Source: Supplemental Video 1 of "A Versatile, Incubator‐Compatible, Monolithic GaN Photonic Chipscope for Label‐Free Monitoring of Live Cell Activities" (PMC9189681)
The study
The authors build a small device that fits inside a cell incubator. It combines a gallium nitride chip, whose photocurrent depends on the refractive index at its surface, with a miniature differential interference contrast (DIC) microscope, and they test it on several kinds of live cells.

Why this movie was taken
It is the imaging part of a first test with living cells. NIH 3T3 mouse fibroblasts were added as a suspension to the chip chamber at 37 °C, on a chip surface without the antifouling polymer coating used in the control (Movie S2). No drug is described for this movie and there is no fluorescent label: the grey image is DIC contrast, made with green 520 nm light and a 40x, 0.6 NA objective. One panel. Printed labels give time blocks, from "0-2 hour" in the first frame to "6-8 hour" in the last; the exact frame interval is not stated. No scale bar is visible in the first and last frames.

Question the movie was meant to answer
Do the shape, position and surface coverage of the cells change over the hours after they are added to the chip, and if so, when and how?

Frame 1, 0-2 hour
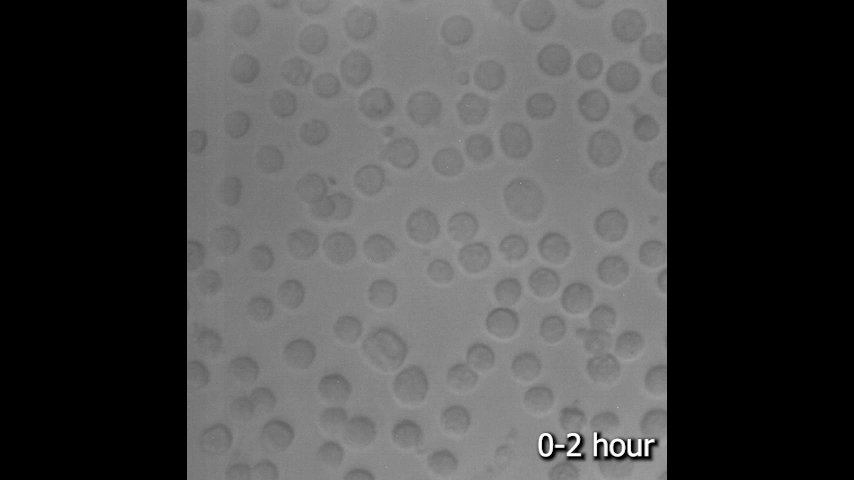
These NIH 3T3 fibroblasts are still in their suspension shape: nearly every cell is a smooth-edged disc in outline, as expected of a sphere, with no broad lamella or elongated body. Fibroblasts depend on anchorage. Once they are detached (probably enzymatically here), they lose their integrin contacts and stress fibres, and contractile cortical actomyosin pulls the cell into a ball.

On an adhesive surface, fibroblasts are known to reverse this. Integrins bind matrix proteins such as fibronectin, adsorbed from serum or secreted by the cell. Signalling through Rac and Arp2/3 then drives actin-rich lamellipodia outward, while maturing focal adhesions and myosin II provide traction for polarity and crawling. The uncoated chip should permit protein adsorption, so the experiment asks whether and when these cells spread, move and cover more surface, bringing more cytoplasm close to the index-sensitive GaN.

For now, the cells leave wide bare areas between them. Most are single, and a few touch in pairs or small clusters, probably through chance settling. Some have small bumps or knobs at their margins, which could be blebs, early protrusions or attached fragments. The size differences may reflect cell-cycle stage. DIC shows refractive-index gradients, so one frame cannot tell resting cells from weakly attached ones.

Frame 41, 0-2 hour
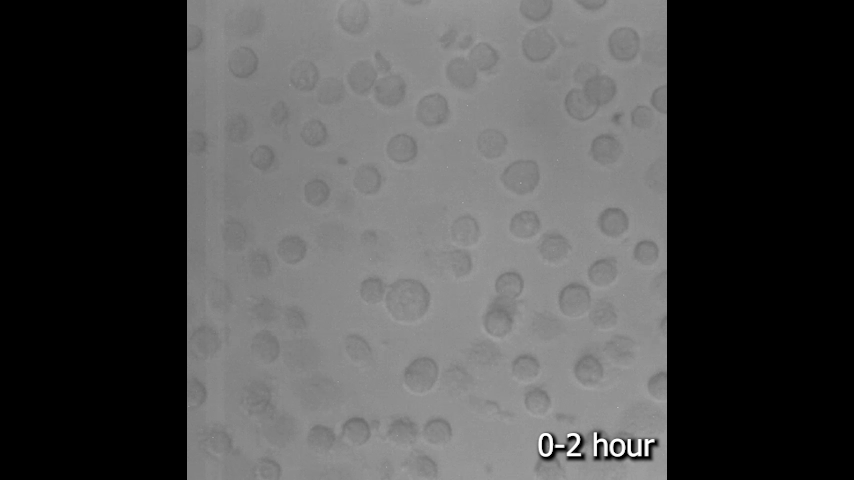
Spreading has probably begun, one cell at a time, as adhesions start to overcome the cortical tension that kept these fibroblasts round. Many cells stay in place but lose their sharp rims over successive frames and become faint patches, some broader than the original disc. A thinning cell deflects light less at its edge, so it loses DIC contrast as it flattens. Neighbours remain crisp, which argues against a general focus shift, although individual cells lifting out of focus cannot be excluded. No lamellipodial edge is clearly resolved.

The cells that are still round wander and regroup, most noticeably early on; the largest one shifts by about its own diameter and rounds up from an oval. Such uneven displacement suggests weak anchorage, with settling or medium flow moving cells, rather than polarized crawling. One round cell comes to overlap a fading neighbour, as expected if that neighbour is now thin. The staggered timing probably reflects differences in surface contact and integrin engagement.

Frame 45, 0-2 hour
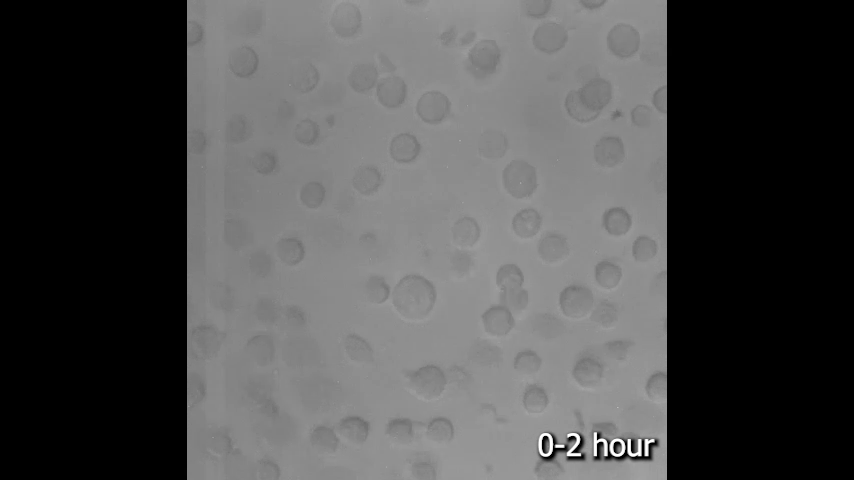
Some of the fibroblasts that are still round are starting to change shape at the margin, a possible second sign of early attachment beside the fading. One cell below the largest one gains a short point on one side and a finely fringed rim, and another goes from a disc to an angular outline. Filopodia or small ruffles could produce this, with actin pushing out locally and cortical tension pulling between a few anchored points, but blebs or contact with a neighbour remain possible.

Most cells barely move, so anchorage differs from cell to cell. One loose cell shifts around two nearly stationary neighbours, overlapping first one and then the other; such back-and-forth movement suggests a weakly held cell jostled by flow rather than directed crawling. Elsewhere, two touching cells come to overlap.

The faint patches stay at the sites of the original discs, some of them broader than those discs, while adjacent round cells keep sharp rims. A cell lifting off the chip would be expected to drift, so flattening in place remains the best reading, although no clear lamella or nucleus is resolved yet.

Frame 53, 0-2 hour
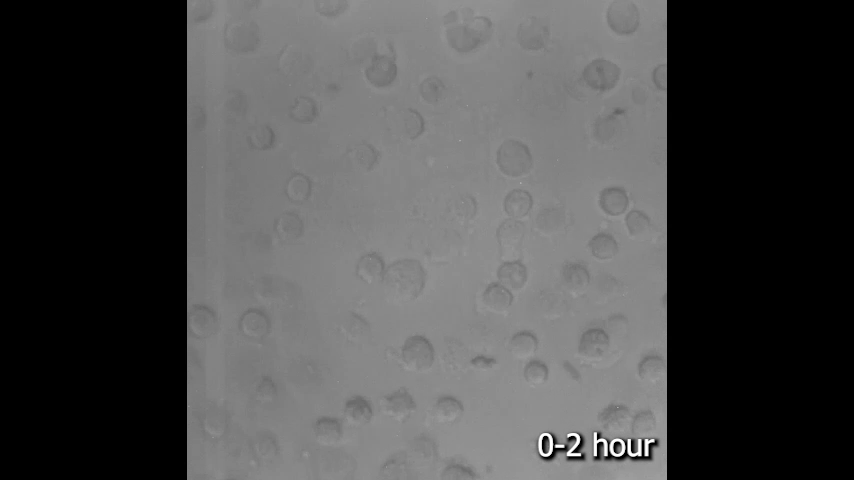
Some fibroblasts are now seen to be flattening against the chip, because a sudden refocus shows a plane that earlier frames missed. The whole field shifts together at that moment, so this shared displacement is not migration. Where discs had faded, broad patches with fine granular texture appear at the same sites, as thin cytoplasm near the surface would, and one has a compact centre that could be its nucleus. This supports fading as spreading. A thin curved sheet also borders a round cell in the lower right; it may be that cell's own lamella or a flat neighbour beneath it. The largest cell has a paler, less circular outline, and some cells near the lower edge have ragged margins, consistent with ruffles or blebs.

Before the shift, a cell in the central cluster separates from its neighbour and becomes oval; afterward it is a pale outline with a neck toward the cell below. It may be thinning and adhering, but focus contributes. The cells below it slide over each other, so anchorage there is still weak.

The point I cited as possible early attachment disappeared quickly and that cell is round again, so it was at most a transient protrusion.

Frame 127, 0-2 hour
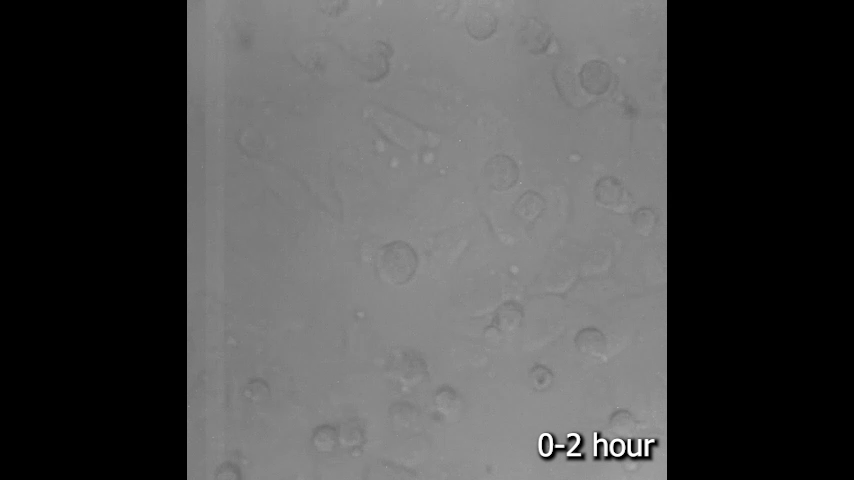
Spreading is now widespread, not confined to a few fibroblasts. Above the centre, a round cell pales, gains a granular skirt and becomes an angular, elongated body that holds its place, all within about 30 frames. In the lower right, a round cell fades to a patch, and broad granular cells with straight shared borders later fill its area, so flattened neighbours already meet there. In the overlapping pair at upper right, a broad, thin sheet with a curved edge emerges around the partner that stays round on or beside it. Below the upper large cell, another turns polygonal. Only about twenty sharp round cells remain, though some may have drifted away. Focus drifts toward the surface, but it cannot by itself turn discs into stretched outlines.

Probably, integrin adhesions now hold well enough for Arp2/3-driven actin to push the margin out, while myosin II pulls between anchored corners and gives the cells an axis. In other work, 3T3 cells on glass spread fastest in the first ten minutes or so after the margin starts to protrude [PMC6310885], so a quick conversion of each cell fits. The largest cell is still round, so timing varies.

The neck I read as possible adhesion vanished as that cell rounded up again, so it was transient.

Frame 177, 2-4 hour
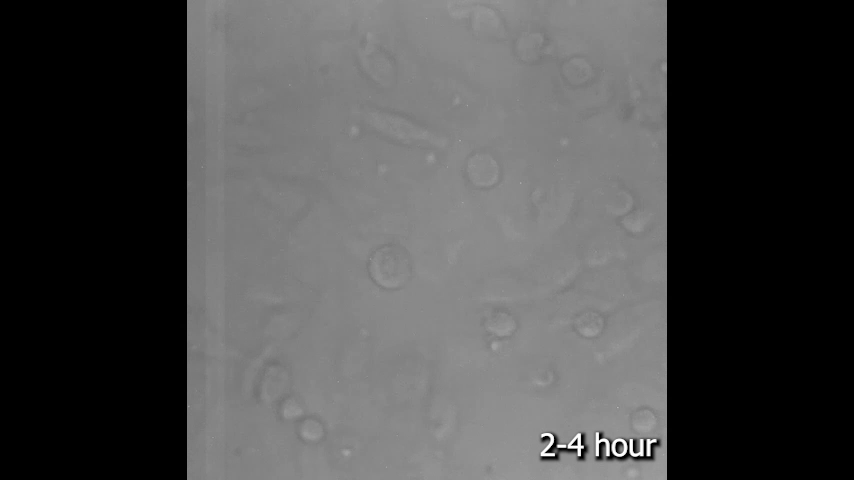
Spreading is now turning into polarization in some fibroblasts, while others stay round and weakly held. The angular cell above the centre lengthens by about a quarter into a long spindle, keeping its place and roughly its width. Probably, adhesions concentrated at the ends let protrusion extend the axis while actomyosin holds in the sides, although adhesions are not visible here. A round cell beyond it becomes oval, then teardrop-shaped; its point lies where a small dense body already clung to it, so the narrow neck may be partly that body. Broad, faint angular outlines on the left and lower right are probably more flattened cells, but shifting focus keeps their number uncertain.

The round cell by the broad sheet at upper right is displaced while still round, so it was probably resting there without firm adhesion. The largest cell and its upper neighbour also remain round; that neighbour fades and then sharpens again, so its fading was not spreading. In the lower right, one cell turns knobby and ragged, then smoother, consistent with cortical blebbing. A small cell nearby shrinks to a crescent, through defocus, lifting or damage.

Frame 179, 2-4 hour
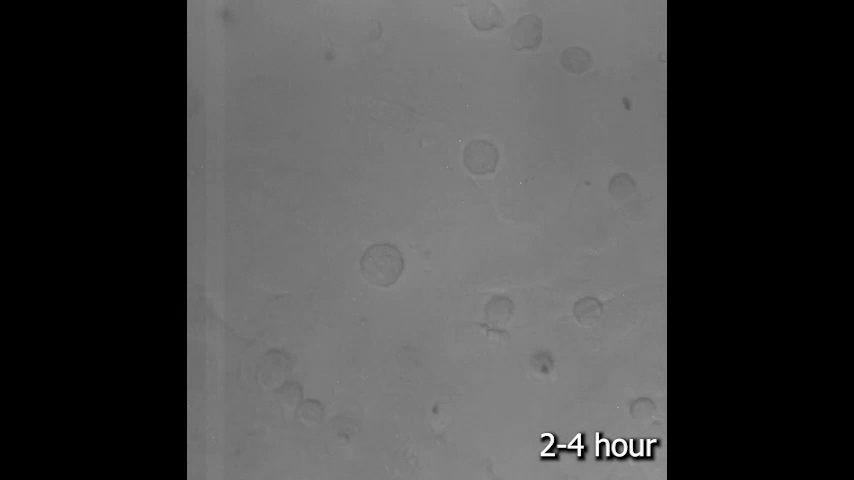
Fibroblasts now seem split between two heights: flattened cells close against the chip, and spheres rising above it. The focal plane evidently changes, because small bright bodies turn dark, so the fading here is not biological evidence of detachment. The spindle fades to a faint outline in its original place while round cells keep their rims, as expected if it is thin and still anchored. The teardrop cell beyond it is no longer resolved, so its fate is unknown.

The round cells show no sustained spreading, suggesting that cortical tension still outweighs adhesion in them. The largest stays circular and shifts about a quarter of its diameter relative to its neighbours, probably because it is weakly held. The right-hand round cell has a thin line running from its margin, possibly a filopodium or a flat neighbour's edge.

The crescent I described as shrinking is now a small disc with a dense spot, so defocus was the likelier explanation.

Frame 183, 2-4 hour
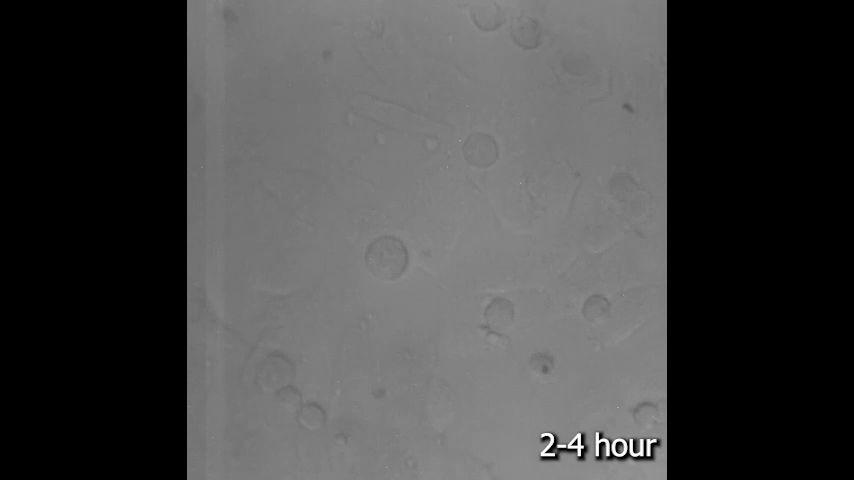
Refocusing toward the chip supports the two-height reading: some fibroblasts are flat and anchored while others sit above them as spheres. The spindle returns in its earlier place as a long, narrow outline more than twice the largest cell's diameter, so its fading was optical and its polarized shape has lasted. Long, faint edges also emerge between the round cells on the right, probably from other spread cells. Focus reveals them, so I cannot say how much they grew in this interval.

The round cells still do not flatten. The largest keeps its circular rim while drifting slightly, consistent with strong cortical tension and weak anchorage. The right-hand round cell shifts by a fraction of its diameter while faint lines beside it persist, so the line I called a possible filopodium more likely belongs to a flat neighbour. The central cell looks squarer briefly, then rounds again, without gaining a stable lamella. A curved edge beyond the lower-left cell could be its own thin margin or a cell beneath it.

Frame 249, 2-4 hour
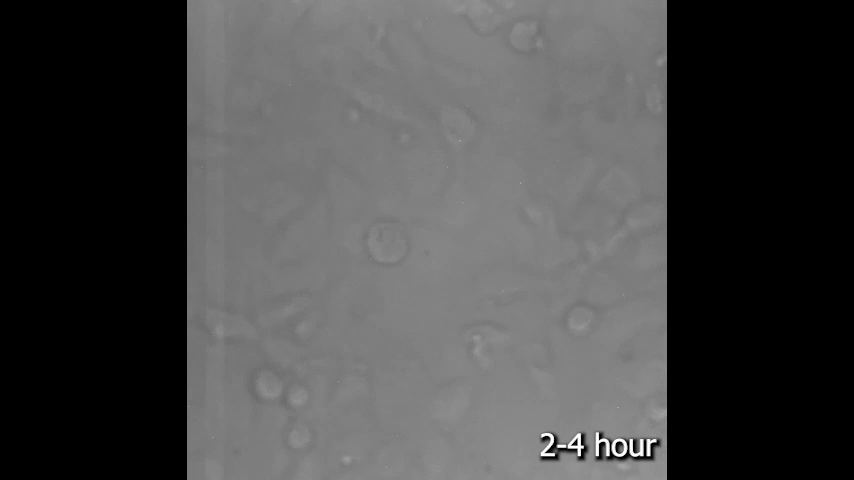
More fibroblasts are shifting from tension-dominated spheres to anchored, polarized shapes, including some that had held out. The upper neighbour of the largest cell becomes polygonal beside the spindle, then tapers to a point, and it stays angular as focus changes. Adhesions at a few corners probably now resist cortical pull. The central cell above the small bright bodies loses its disc outline and becomes an irregular arch with a knobby ridge; this could be ruffling and spreading, but blebbing or damage is possible.

At lower left, long tapered bodies appear beyond the round chain, so the curved edge there probably belonged to a separate flat cell. The chain's round cells rearrange without flattening. On the right, broad outlines meet, then shift within the interval, suggesting active spread cells in contact, although the brightening is partly focus. The largest and right-hand cells remain essentially round, so attachment is still staggered.

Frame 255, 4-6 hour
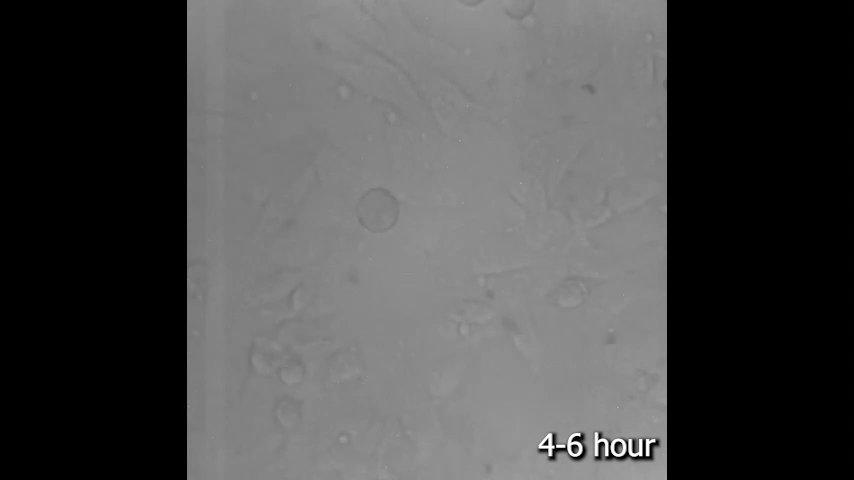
Adhesion is now winning over cortical tension in more of these fibroblasts, and the right-hand holdout has begun to spread. That cell goes from a disc to a granular, lemon-shaped body with tapered corners and keeps this form as focus varies, so integrin contacts at the corners probably now resist myosin-driven rounding. The upper neighbour of the largest cell is no longer a compact body; long, nearly parallel edges of thin cells run through its area beside the spindle, so it has probably flattened among them, although its identity is uncertain.

The whole field shifts and refocuses at the start of this time block, so the shared displacement is not migration, and newly visible edges need not be new growth. The largest cell remains a smooth disc, probably still unspread. The central arch resolves into a flat, lens-shaped cell with a small round body at its margin, making the blebbing I suggested less likely.

One cell does change after the jump: the largest member of the lower-left round cluster goes within a few frames from a smooth oval to an irregular, lobed outline. Such abrupt cortical deformation could be the start of cytokinesis or blebbing.

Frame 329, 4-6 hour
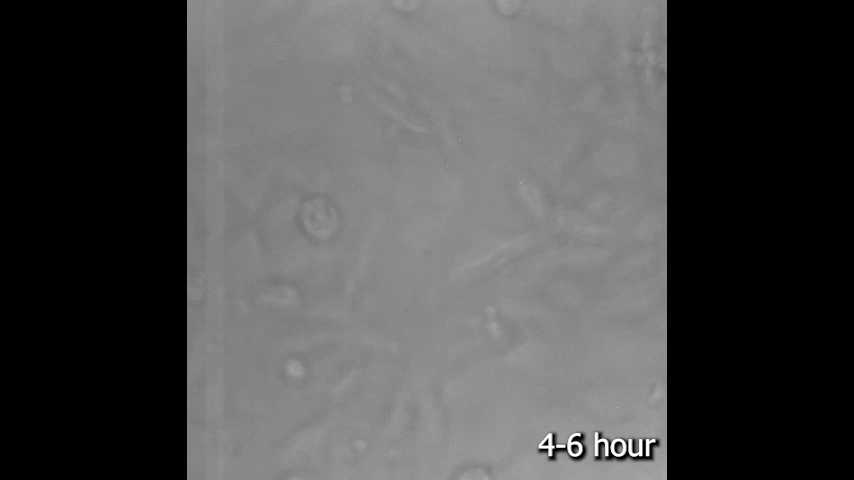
The largest round cell of the lower-left cluster probably divides, so a cell can go through mitosis while its neighbours are still spreading. The lobed outline breaks into a seething group of knobs, then resolves into two separate bodies beside the older round neighbour. Cytokinesis with cortical blebbing fits, but no furrow or chromosomes are resolved, and one body soon breaks into smaller beads, so apoptotic fragmentation remains possible. Both bodies then fade, by spreading, lifting or defocus, leaving one round cell there.

Polarization also advances. The slender cell right of centre lengthens to about one and a half times its earlier extent and tilts. Protrusion against firm end adhesions, with myosin II narrowing the sides, would explain this, although blur probably adds to its apparent width. Tapered bodies also become clearer near the lower edge.

The largest cell moves steadily leftward by more than its own diameter while landmarks near the upper spindle shift little. A round cell at the upper edge moves the same way, but its neighbour hardly does. Slow flow carrying poorly anchored cells fits better than polarized crawling. The largest cell ends slightly oval, without a lamella.

On the right, a broad cell gathers into a knobby body and then fades, possibly retracting or blebbing. The lemon-shaped cell also fades, so its continued spreading is unproven.

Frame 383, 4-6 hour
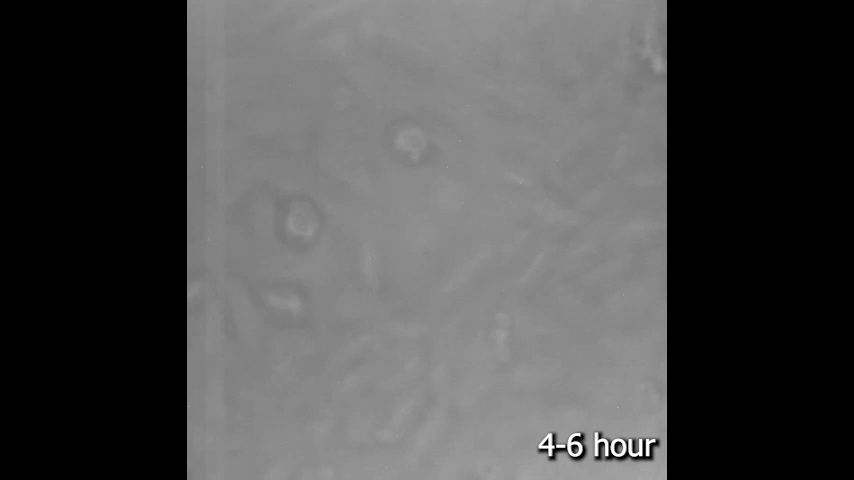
Rounding up now runs alongside spreading, so attachment is reversible in these fibroblasts. The spindle-shaped cell in the upper part of the field draws in its ends, thickens to a short oval and becomes a compact, rimmed sphere, staying near its original site. Mitotic entry would explain this: in other adherent cells, Ect2-activated RhoA stiffens and rounds the cortex [PMC3763371] while focal adhesions are dismantled [PMC9106588]. No chromosomes or cleavage are visible, so contraction and detachment remain possible. The small knob at its side is probably a separate compact body, because it already lay along the spindle before the cell rounded; it is therefore poor evidence of blebbing.

The last round cell of the lower-left cluster does the opposite: it shrinks to a flat oval and merges into the faint layer, probably by spreading, though lifting cannot be excluded. The lens-shaped cell right of centre also narrows to a thin streak.

The largest cell's drift slows and its outline becomes slightly angular, hinting at firmer anchorage, but it forms no lamella. Elongated cells now occupy much of the surface, many lying nearly parallel with neighbours.

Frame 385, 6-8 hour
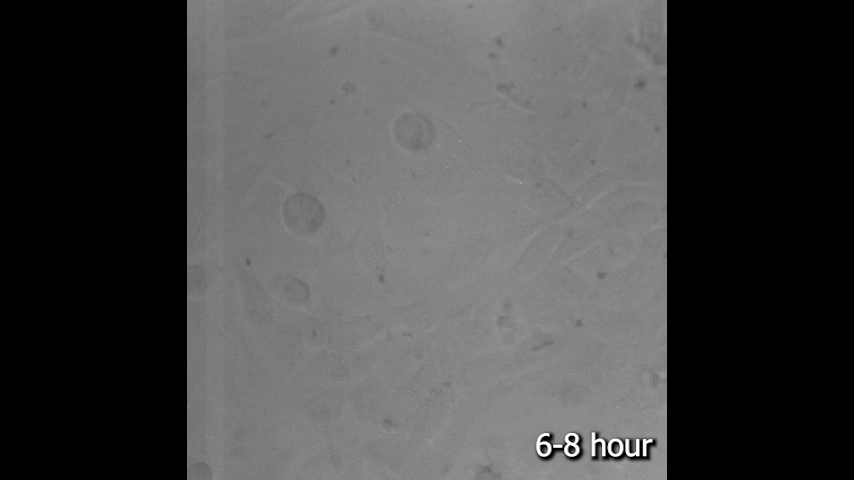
The fibroblasts are mostly holding the states they had reached: a thin, anchored layer on the chip with a few tension-dominated cells still rounded on it. The focus changes abruptly at the new time block, so the crisper edges do not show a burst of spreading. On the right, long thin cell margins lie nearly parallel and cross where faint streaks were before, consistent with sustained adhesion and polarity, with neighbours touching or overlapping.

The cell that rounded up from a spindle is still near its site, now a smooth disc about as wide as the largest cell. A dense spot now overlies its edge where the small adjoining body was, and small bodies elsewhere also change contrast with the refocus, so the spot is probably that body rather than chromatin. No metaphase plate or cleavage furrow is clear, so mitosis remains unproven.

The largest cell is again a clean disc, so the angularity I read as firmer anchorage was probably optical. Below it, a smaller cell shows a polygonal outline and a faint tapered extension, suggesting partial attachment.

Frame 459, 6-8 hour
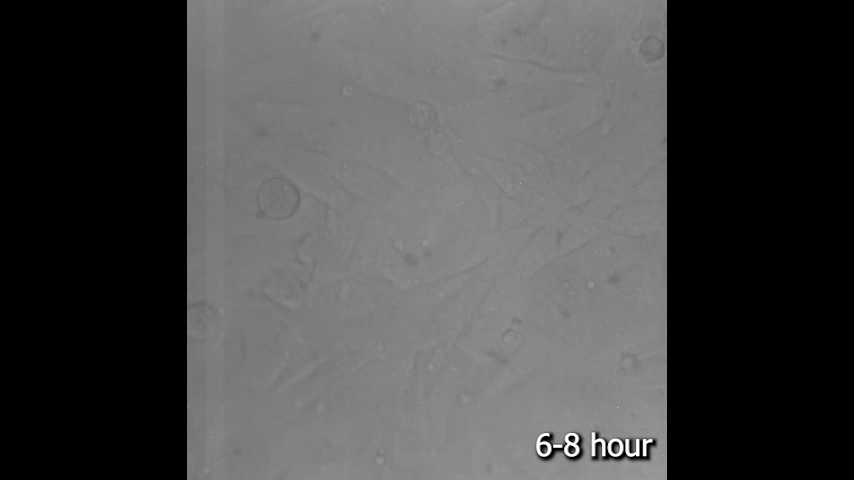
The fibroblast that rounded up from a spindle has probably divided, which strengthens the mitotic reading I left open. It stays a smooth sphere for over half the interval, then quickly gives way to an irregular, knobby body stretched along one diagonal. By the end, two smaller round bodies touch at the same site. Known cytokinesis fits: a RhoA-driven actomyosin ring pinches the sphere into two daughters, which later respread. No chromosomes or furrow are resolved, and the two bodies look unequal, so blebbing or apoptotic fragmentation remains possible.

The largest cell, by contrast, stays a single disc and drifts by over half its diameter, still weakly anchored after hours on the chip. The small body now at its margin was previously separate, so it is not a bleb. The polygonal cell below it becomes a broad, granular patch, consistent with spreading.

Focus lowers toward the chip, revealing long, tapered margins across most of the surface, so this high coverage need not be new growth.

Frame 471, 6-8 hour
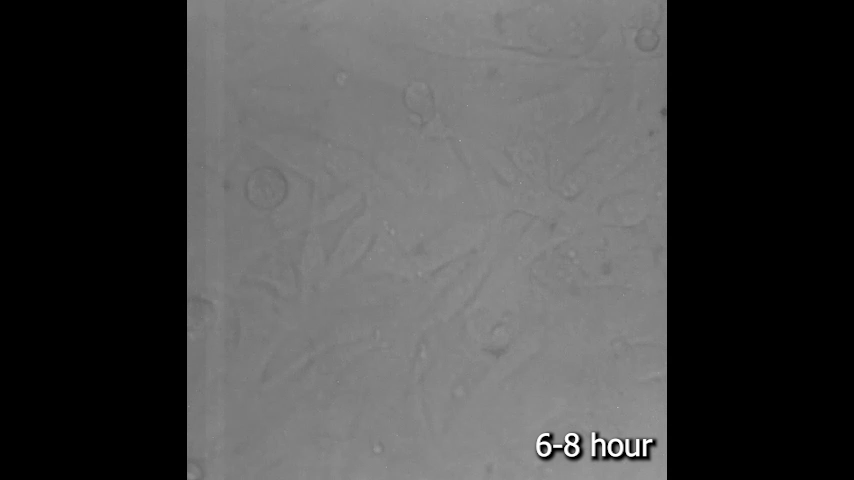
The two presumptive daughters now behave as post-mitotic fibroblasts often do, changing shape and beginning to reattach, which supports division over fragmentation. The upper body enlarges from a small disc to an oval, then a teardrop, and ends as a smooth oval. The lower one goes from round to a flattened lobe, then merges with the faint cell margin running away from the site. Small bright knobs come and go between them, probably blebs from a still-contractile cortex. Renewed integrin contact would let actin push these margins outward, though no nuclei are resolved.

Below the largest cell, a knobby, arched body gives way to narrow, lens-shaped outlines lying side by side, consistent with spreading and polarization. Their sharpest appearance coincides with a late focus change, and their identity is uncertain.

The largest cell remains a disc; much of its late displacement is shared by the field. The small body at its margin separates, confirming it was only loosely associated. Overall coverage appears stable.

